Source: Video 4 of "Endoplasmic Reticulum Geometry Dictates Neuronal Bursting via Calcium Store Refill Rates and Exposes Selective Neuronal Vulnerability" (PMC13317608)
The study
The authors change the shape of the endoplasmic reticulum (ER) in human cortical neurons made from induced pluripotent stem cells (NGN2-induced iNeurons), image calcium, and ask whether ER structure matters for neuronal activity.

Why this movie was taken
It tests one of two unrelated ways of distorting the ER. Some cells in the culture express Halo-tagged neuroserpin G392E, a dementia-linked mutant protein that accumulates inside the ER; it was switched on with doxycycline about a week before imaging. Cells without it in the same field serve as controls. Left: mutant neuroserpin (magenta; far-red Halo dye, JF646 on the label, JFX650 in the legend). Middle: cytosolic calcium from the genetically encoded sensor Neuroburst, in false colour (apparently blue low, red high). Right: merge. Live confocal imaging at about 2.3 frames per second, 140 frames, about 61 s on the printed clock. No stimulus or drug addition is described. Scale bar 50 µm.

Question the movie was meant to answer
How does cytosolic calcium behave over time in neurons that express the mutant neuroserpin and in neighbours that do not?

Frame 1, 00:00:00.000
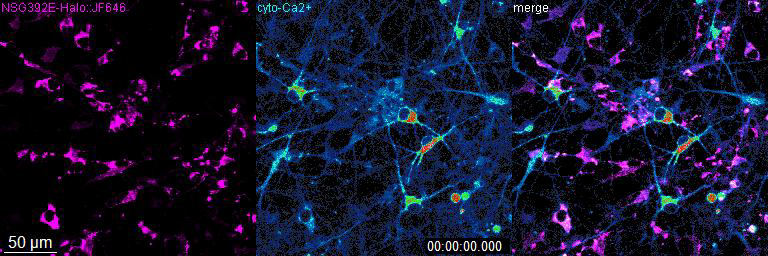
These are human cortical iNeurons, whose branches intermingle into a network that can fire without any stimulus. In neurons generally, action potentials open voltage-gated channels and calcium enters the cytosol. Plasma-membrane pumps and exchangers then remove it, and SERCA pumps some into the ER, which can release it again through IP3 and ryanodine receptors. The ER runs through soma and neurites, so its shape could affect how calcium is buffered, released or replenished. Here the ER is challenged with neuroserpin G392E, which is known from other work to be retained in the neuronal ER as polymers, thought to let calcium leak out (PMC3889810). In this field it fills many somata as dense clumps, sparing the nucleus in the clearest cell, as expected for ER retention, with scattered puncta probably in neurites.

Neuroburst signal is uneven: a few somata and their proximal processes are high, while most of the network is dim. Two adjacent central neurons are brightest, with dark nuclei that suggest the sensor is largely excluded there, and show little or no mutant protein. Many mutant-laden cells are dim. The bright upper-left soma abuts a mutant crescent, but that crescent curves around a separate dark nucleus, so it probably belongs to a neighbouring cell. One frame cannot separate a calcium transient from high resting calcium or sensor expression; each cell's change over time must decide. Small, round, bright bodies may be unhealthy cells.

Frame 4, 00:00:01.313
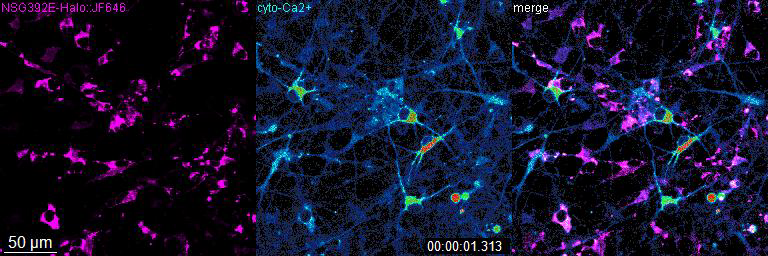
Cytosolic calcium eases down in most of the active neurons. The round central neuron beside the cluster slips from near the top of the scale to a middling level, and a small soma and the elongated neuron near the left edge fade too, as do parts of the neurite network. The fall is stepwise over about a second, a pace that would fit pumps and exchangers clearing calcium, plus the sensor's own slow release of it. One small soma at the top of the cluster runs late: its calcium is still rising and peaks at about 0.9 s. The recording therefore probably opened just after the peak of a burst that began before it, with this cell turning over last.

The neighbouring spindle-shaped neuron stays high, though saturation of the colour scale could hide a small decline. The small round bodies also stay high, consistent with lost calcium control, and their steadiness makes bleaching an unlikely cause of the fall. The mutant neuroserpin deposits do not change, as expected for ER-retained protein over a second. The interval is too short to compare cells with and without it.

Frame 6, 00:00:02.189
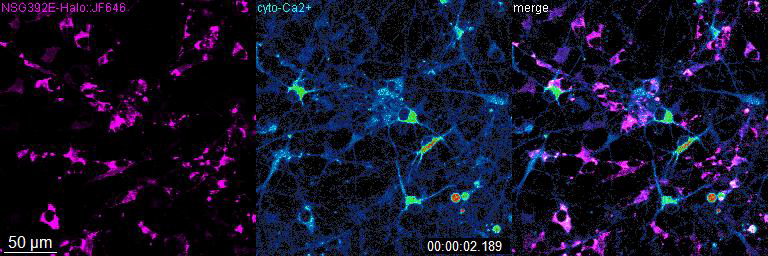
Cytosolic calcium keeps falling across the active neurons, and the spindle-shaped neuron now joins in. It stays near the top of the scale at first, then drops mostly in the last half second. Its earlier steadiness was therefore probably saturation of the scale hiding the start of the same decline. The round neuron beside the cluster, the upper-left neuron and the upper soma step down progressively, several neurites dim with them, and the late cluster soma has begun to decline. A shared, gradual fall without any new rise fits recovery from a burst that many of these connected cells shared, with pumps and exchangers still clearing calcium.

The largest small round body holds its signal, so bleaching is unlikely to explain the shared fade. If it is a dying cell, its steady signal fits lost calcium regulation.

The upper-left soma recovers like its neighbours. The mutant neuroserpin against it seems to sit in an adjoining cell with its own nucleus, so this recovery says little about a distorted ER. The ring-shaped, mutant-laden cell at lower left stays low with little change, showing no transient yet.

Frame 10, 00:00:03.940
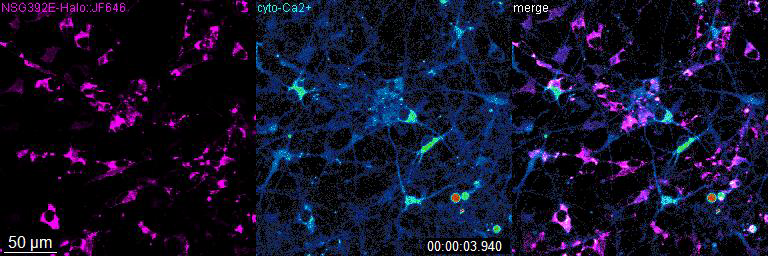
Cytosolic calcium is still draining from the neurons that were high at the start, with no new transient to interrupt it. The spindle-shaped neuron loses its near-maximal core over about 1.7 s and settles at a middling level, while the round neuron beside the cluster and the triangular neuron below it slip lower in small steps. A tail now lasting about four seconds is long for a single spike. It would fit the large calcium load of a burst, with pumps and exchangers probably working against calcium that mitochondria took up and are slowly releasing.

The largest round body stays high and its neighbour barely changes, so true clearance, not bleaching, is the likely cause in the neurons.

The upper-left soma, which adjoins a mutant-laden cell, keeps falling alongside neurons with little mutant protein nearby. The ring-shaped mutant-laden cell stays low, so it offers no transient whose recovery could be compared.

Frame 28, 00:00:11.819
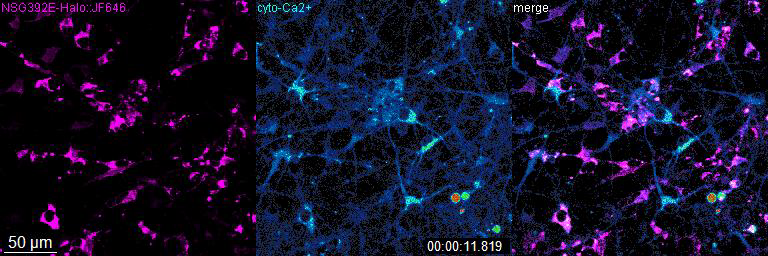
The active neurons finish clearing calcium from the initial burst and settle toward a resting level, and no neuron fires a visible new transient for almost eight seconds. The spindle-shaped neuron had not yet settled at the last note: its core keeps falling until about 7 to 8 s, then stays nearly flat. The upper-left soma and the round neuron beside the cluster also lose most of their remaining excess early on. A fast fall followed by a slow approach to a floor is what extrusion and SERCA uptake would produce as calcium nears rest, slowed by the sensor's own kinetics.

The small round bodies hold their high signal, so bleaching is unlikely to explain the plateau's timing. The somata that remain brighter than the network may simply hold more sensor or have higher resting calcium.

The upper-left soma levels off on a similar schedule to the spindle-shaped neuron, as expected if the mutant neuroserpin beside it belongs to its neighbour. The ring-shaped mutant-laden cell stays low, but its silence means little while its neighbours are quiet too; the next burst will be the better test.

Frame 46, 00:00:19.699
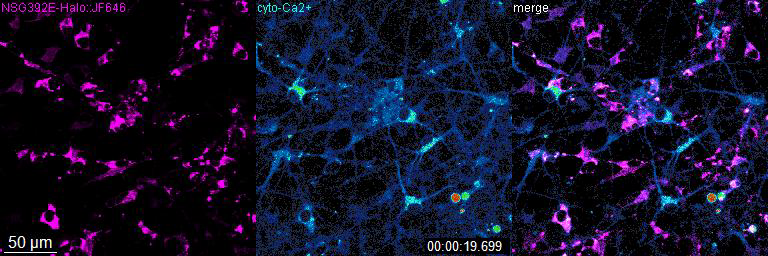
One neuron breaks from the quiet network: the upper-left soma, which had levelled off, regains calcium over roughly the first 1 to 3 s and stays moderately raised to the end of the interval. The rise is small, stays mostly in the soma, and shows no sharp peak or synchronous rise in its neighbours, so it is not another network burst. Repeated low-rate firing, with entry roughly balancing extrusion, could hold calcium at such a level, as could slow release from the ER; this movie cannot separate them. The mutant neuroserpin crescent against it curves around another nucleus and does not rise with it, so this activity probably says nothing about a distorted ER.

Most other neurons stay near their floor. The spindle-shaped, round and triangular neurons change little. From about 18 s the right-edge neuron creeps up slightly in its soma and long process, a weak rise that would fit a few spikes of its own. The ring-shaped mutant-laden cell still shows no clear transient, as do most neighbours with little mutant protein.

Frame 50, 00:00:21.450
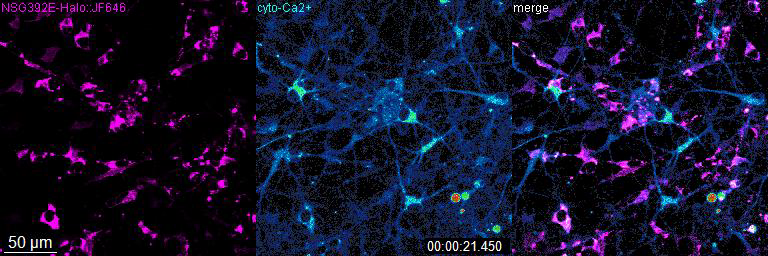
After a long quiet stretch, the network appears to be starting to fire again. For most of the interval the neurons stay near their floor, apart from the upper-left soma and a slight elevation in the right-edge neuron; then, in the final frame step of about 0.4 s, calcium rises in separated parts of the network. Thin neurites light up along much of their length, including a fine process crossing toward the left edge, and the right-edge neuron brightens in its soma and long process together. The round neuron beside the cluster, the small left soma and the elongated left-edge neuron rise modestly, while the spindle-shaped and triangular neurons do not rise yet.

Such an abrupt, widespread onset fits action potentials spreading through axons and synapses, opening voltage-gated channels, better than a slow wave of ER release. Neurites probably stand out first because their small volume fills quickly, although the right-edge soma shows that not every soma lags; that neuron may simply fire early.

The upper-left soma keeps its earlier moderate level. The ring-shaped mutant-laden cell shows no clear rise yet, but one frame into the event is too early to call it a non-responder.

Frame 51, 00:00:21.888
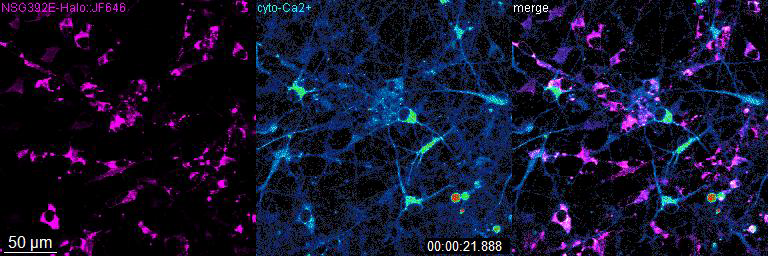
The network burst takes hold: calcium now climbs in most of the active somata, confirming that the rise in neurites one frame earlier was the start of a shared event. In this single step of about 0.4 s, the round neuron beside the cluster, the spindle-shaped neuron and the triangular neuron below all step up together, and their proximal processes stand out more. The right-edge neuron, already raised, gains only a little more in its soma. The other somata probably lag because their larger volume needs more spikes to fill, and because the sensor itself responds slowly. Their near-simultaneous rise fits synaptically shared firing, with calcium entering through voltage-gated channels; ER release could add to it.

The small round bodies do not join in, as expected if they are not firing cells.

The upper-left soma may edge above its earlier level, though the step is close to its flicker. The elongated left-edge neuron brightens along its process; the mutant neuroserpin clumps flanking its upper end do not brighten with it and probably belong to other cells. The ring-shaped mutant-laden cell still shows no clear rise. Peak responses are needed before comparing them.

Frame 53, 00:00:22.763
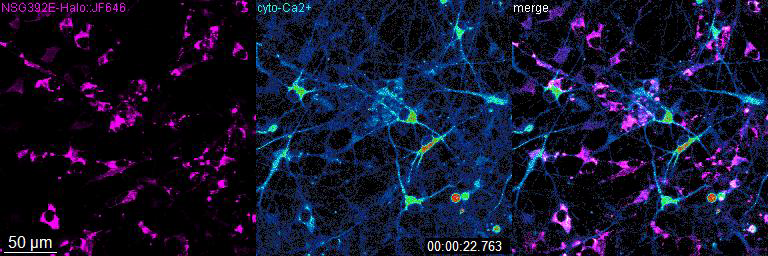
The burst is still building: calcium keeps accumulating in the somata about 1.3 s after the neurites first lit up. The spindle-shaped neuron climbs through both frame steps until its core is near the top of the scale, and its paired processes fill too. The round neuron gains mainly in the first step and then nearly levels off, while the triangular neuron gains mainly in the second. A climb this long fits repeated spikes adding calcium faster than pumps and SERCA remove it, with the sensor's slow response stretching the rise; calcium-induced release from the ER could contribute but cannot be separated here.

More cells are now visibly involved, including the elongated left-edge neuron, the small soma near it, the upper soma, the small soma at the top of the cluster and fine processes across it. The upper-left soma also climbs clearly in the second step, so this independently active cell takes part in the network burst as well. Both it and the elongated neuron lie beside mutant neuroserpin without visibly containing it, so proximity to a mutant-laden cell does not prevent participation. The ring-shaped mutant-laden cell still shows no clear rise.

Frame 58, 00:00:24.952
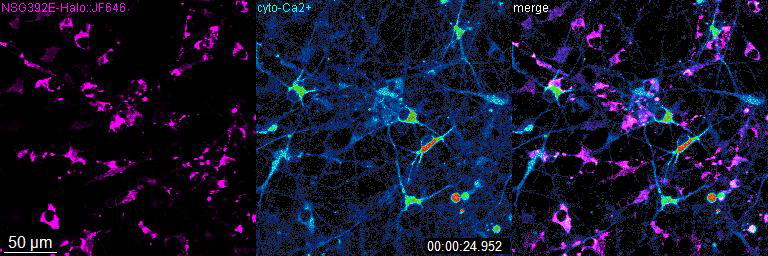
The burst passes its peak, and calcium turns over in fine processes before somata. The process crossing the central cluster fades from about 23.5 s and the right-edge neuron's long process from about 24 s, while the spindle-shaped and round neurons are only then reaching their highest levels. The round neuron resumes its rise, so its earlier levelling was only a pause; it peaks around 23.6 to 24.1 s and is falling by the end. The spindle-shaped neuron fills most of its core to near the top of the scale, where saturation could hide its exact peak, and has receded only slightly.

Thin neurites have more membrane per volume, so pumps and exchangers probably empty them sooner once firing slows. Somata hold a larger load, with mitochondrial and ER uptake and release probably shaping their slower turnover.

The elongated left-edge neuron only begins to dim at the end, and the upper-left soma peaks with its neighbours and stays high. The ring-shaped mutant-laden cell shows no clear transient even as its neighbours peak. That makes non-participation likelier, but one cell cannot show that mutant neuroserpin is the cause.

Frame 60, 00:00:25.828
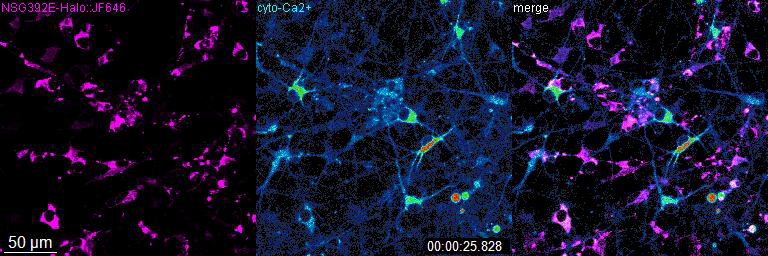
The somata now join the neurites in recovery, as calcium removal overtakes entry across the network. Calcium falls through both frame steps in the round and triangular neurons and the elongated left-edge neuron, and mainly in the second step in the small soma beside it. The spindle-shaped neuron declines more slowly, its near-maximal core only thinning, probably because it took on the largest load, though saturation may still hide part of its fall.

This stepwise, shared decline resembles the one at the start of the movie. Having now seen a burst rise and decay, we can be more confident that the recording opened in the tail of an earlier one.

The upper-left soma holds nearly steady, so it is slower to turn over than most of its neighbours. The ring-shaped mutant-laden cell stays flat. It gives a resting Neuroburst signal similar to that of the small left soma and the elongated left-edge neuron, both of which responded strongly, so weak sensor expression is an unlikely reason for its silence; poor synaptic connection or poor health still could be.

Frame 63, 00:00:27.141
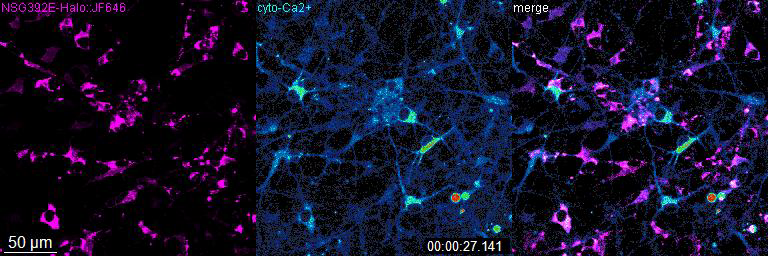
The network keeps clearing its burst calcium, and the spindle-shaped neuron, slow to turn over, now falls at every frame step. Its near-maximal core shrinks to scattered spots and is essentially gone by the end, about three seconds after the round neuron peaked, while its paired processes dim too. The round neuron, the upper soma and the elongated left-edge neuron also decline, and the triangular neuron fades more gently because it has less left to lose. With no new rise, removal by plasma-membrane pumps, exchangers and SERCA probably dominates, slowed by the sensor's kinetics. The largest round body stays high, so bleaching is an unlikely cause.

The upper-left soma now loses calcium clearly, falling to about the raised level it held before the burst. Its burst load is therefore cleared like that of its neighbours, although whether its own low-rate activity continues is not yet visible. The ring-shaped mutant-laden cell shows no change beyond frame-to-frame flicker.

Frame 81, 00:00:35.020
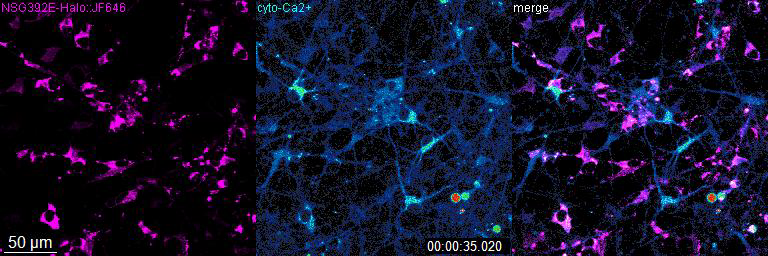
The network returns to rest after its second burst, and the upper-left soma again departs from its neighbours. The round neuron beside the cluster loses most of its remaining excess calcium in the first step or so, while the spindle-shaped neuron falls until about 30 to 31 s and then flattens, some seven seconds after the burst peaked. The fast-then-slow approach matches the first recovery, as expected if the same pumps, exchangers and SERCA clear a similar load each time.

The upper-left soma loses its earlier raised level altogether, reaching its floor at about 31 s and resting there for some three seconds. It then regains calcium from about 34.5 s without a shared rise in the network. This second solitary rise suggests a recurring property of this cell, probably its own low-rate firing or ER release. The mutant-laden cell against it does not visibly rise with it.

The ring-shaped mutant-laden cell shows no distinct transient, and the mutant protein deposits stay put.

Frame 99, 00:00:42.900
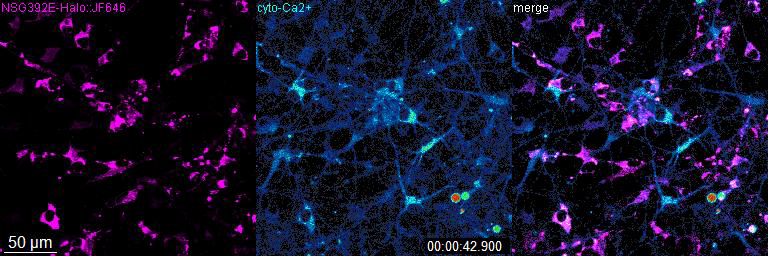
The upper-left soma completes a slow calcium transient of its own while most of the network rests. Its calcium keeps climbing until about 37 s, spreads into its short proximal processes, then falls back to its floor by about 41 s. Its neighbours do not follow, so a cell-autonomous source remains likely, either a run of its own spikes or ER release. The mutant-laden cell against it shows no matching transient.

It is not the only neuron active between bursts. The right-edge neuron and its long process rise faintly at about 38 to 40 s and recover. The round neuron beside the cluster gains calcium modestly at about 41.5 to 42.5 s and is already falling at the end. The small soma at the top of the cluster starts a clearer rise in the last second or so. These scattered rises do not coincide, so they look like isolated firing in single cells and not a shared burst.

The spindle-shaped neuron stays near its floor, and the ring-shaped mutant-laden cell shows no clear transient.

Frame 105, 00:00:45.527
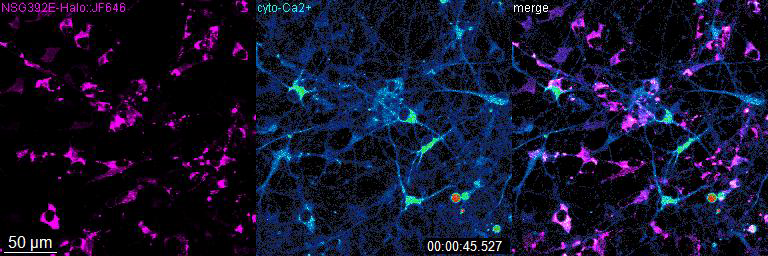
The third network burst begins in earnest in one frame step of about 0.4 s at the end of the interval. Most neurons stay near their floor until about 45 s, when the triangular neuron and perhaps the spindle-shaped neuron edge up first. Then both, with the round neuron beside the cluster, step up together as their processes and separate fine neurites light up. This fits synaptically spread firing opening voltage-gated channels, about 24 s after the last onset.

Some cells move earlier. The small cluster soma's solitary transient peaks at about 43.8 s and falls back before the shared onset. The upper-left soma and the right-edge neuron, with its long process, both start climbing at about 44 s, over a second ahead. The right-edge neuron also brightened with the earliest neurites last time, so it may lie near the start of the chain, while the upper-left soma's earlier solitary rises triggered no prompt burst. A lead alone makes neither a pacemaker.

The ring-shaped mutant-laden cell shows no clear rise, but the burst has only just begun.

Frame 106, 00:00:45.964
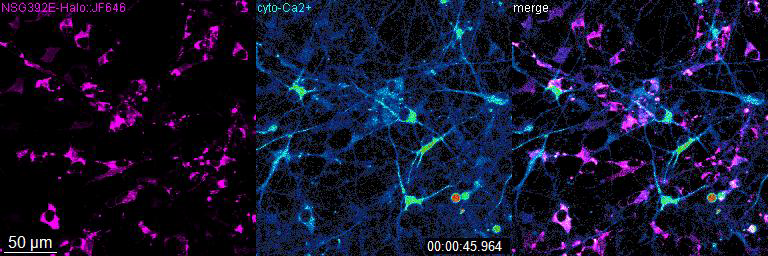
The third burst spreads through the network within one 0.4 s step, recruiting cells that had barely responded at its onset. The upper soma and its processes, the elongated left-edge neuron and the small soma near it all gain calcium. Fine processes stand out sharply, including the one crossing the cluster and one descending toward the right-edge neuron, which also brightens. Such rapid recruitment of separated cells fits synaptically driven spikes opening voltage-gated channels.

The spindle-shaped neuron climbs most clearly among the central cells, with a few spots in its core nearing the top of the scale and its paired processes filling. The triangular neuron rises less, and the round neuron changes little after its first step. Many of the same cells took part in the previous burst, suggesting stable connectivity.

The upper-left soma, already raised, continues its gradual climb. The elongated neuron responds again although mutant neuroserpin clumps flank it; the clumps stay flat, so they probably belong to other cells. The ring-shaped mutant-laden cell still shows no clear rise.

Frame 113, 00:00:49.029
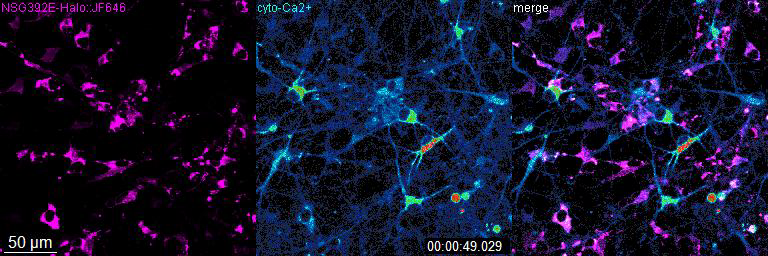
The third burst reaches its peak, and fine processes again begin emptying before somata. The process crossing the cluster fades from the first step and is nearly lost by about 48 s, and the right-edge neuron's process dims too. Over the same period the spindle-shaped neuron fills most of its core to near the top of the scale by about 47.5 s and holds there, receding only slightly at the end. The upper soma gains until about 48.6 s. The round neuron peaks near 47.7 s with only about half its previous rise on the display scale, while the triangular neuron rises more than before, so the firing load is shared differently between bursts. Matching the previous order supports geometry as the cause: thin neurites clear quickly once firing slows, while somata probably balance residual entry and organelle release against pumps and SERCA.

The small soma at the top of the cluster peaks at about 47 s, soon after its solitary transient, then fades slowly. Mutant neuroserpin lies close by, but not over the part that responds.

The upper-left soma climbs to the end, peaking about a second after most of the others. The ring-shaped mutant-laden cell stays flat through a second observed peak, making chance silence less likely, though weak connectivity or poor health remain possible.

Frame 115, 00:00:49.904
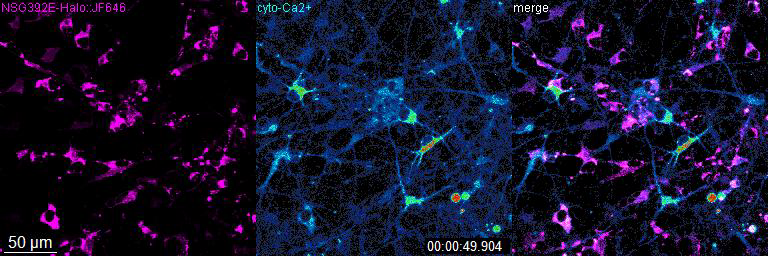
Calcium removal now overtakes entry in the somata, so the third burst moves into its recovery. The spindle-shaped neuron, which had held near its peak, loses calcium in both 0.4 s steps: its near-maximal core thins and its paired processes dim. The round neuron, the upper soma, the elongated left-edge neuron and the small soma near it fade too, and the triangular neuron, which turned over earlier, keeps falling. With no new rise, slowing spikes probably leave pumps, exchangers and SERCA to dominate, as after the earlier bursts. The largest round body stays high, again making bleaching an unlikely cause.

The upper-left soma also eases down from its late peak. Its climb therefore ends close to the shared recovery, though less than a second cannot show whether network input was sustaining it. The ring-shaped mutant-laden cell remains flat, so it still offers no recovery to compare.

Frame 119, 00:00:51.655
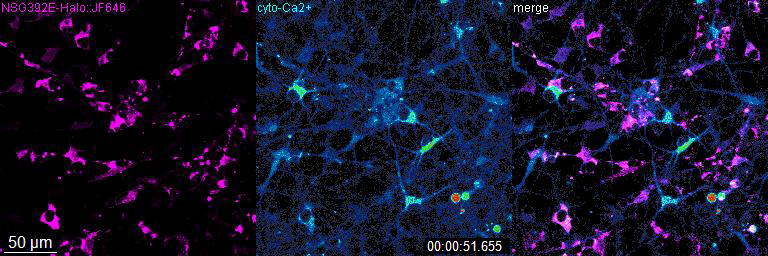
The neurons keep clearing the third burst's calcium, with no new rise to interrupt them. The spindle-shaped neuron falls at every step: its near-maximal core breaks into scattered spots and is almost gone by the end, while its paired processes dim. It reaches this point about six seconds after the burst began, close to its timing in the previous burst. In this cell, that repeatability suggests a similar calcium load and stable removal by pumps, exchangers and SERCA, although the sensor's kinetics set part of the pace. The round and triangular neurons, the upper soma and the elongated left-edge neuron fade more gently, having less left to lose.

The upper-left soma also declines gradually, as it did during the previous shared recovery. Network input may therefore add to its independent activity. The ring-shaped mutant-laden cell remains flat.

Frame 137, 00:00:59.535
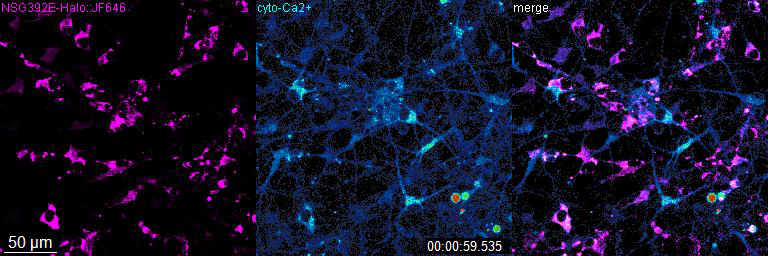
The network settles back to rest after its third burst, with no new shared transient for almost eight seconds. The spindle-shaped neuron loses the last of its near-maximal spots within about a second and falls until about 55 s, then stays nearly flat. The round and triangular neurons lose little, being already near their floor. This is the third fast-then-slow return to a similar level, so removal by pumps, exchangers and SERCA appears to keep pace with each load, without visible calcium build-up between bursts. Bursts began about 24 s apart, so silence here is expected.

The upper-left soma declines over a similar period and levels off at its floor. Unlike after the second burst, it shows no clear solitary rebound yet, so its independent activity looks irregular. The ring-shaped mutant-laden cell shows no distinct transient, which says little while its neighbours rest.

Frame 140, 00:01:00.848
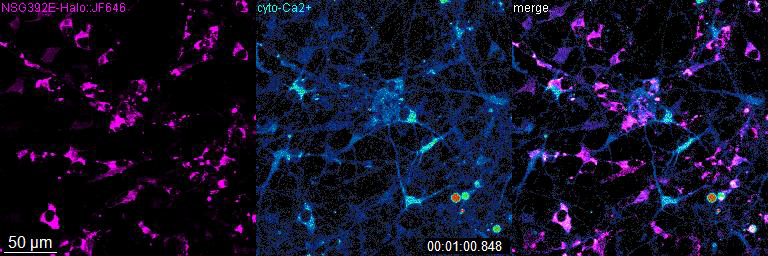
The network stays at rest as the recording ends: over these 1.3 s the spindle-shaped, round and triangular neurons only flicker around their floor, and no processes light up together as they did at each burst onset. The one onset-to-onset interval seen, about 24 s, would place another burst near 69 s, so this quiet does not mean that activity has stopped.

Across the movie, the neurons went through one burst tail and two complete bursts, each followed by a return to a similar low level. Entry during firing was therefore matched by removal, probably by plasma-membrane pumps, exchangers and SERCA. The upper-left soma also rose on its own schedule and recovered each time, but the mutant neuroserpin against it lies in a neighbouring cell. The ring-shaped mutant-laden cell stayed flat through both observed peaks, and so did the other clearly mutant-laden somata. Cells without mutant protein and with similar resting Neuroburst signal responded strongly, which argues against low sensor level as the reason. The field therefore supports weaker burst calcium in mutant-laden neurons, without showing whether ER distortion, lost input or poor health causes it.

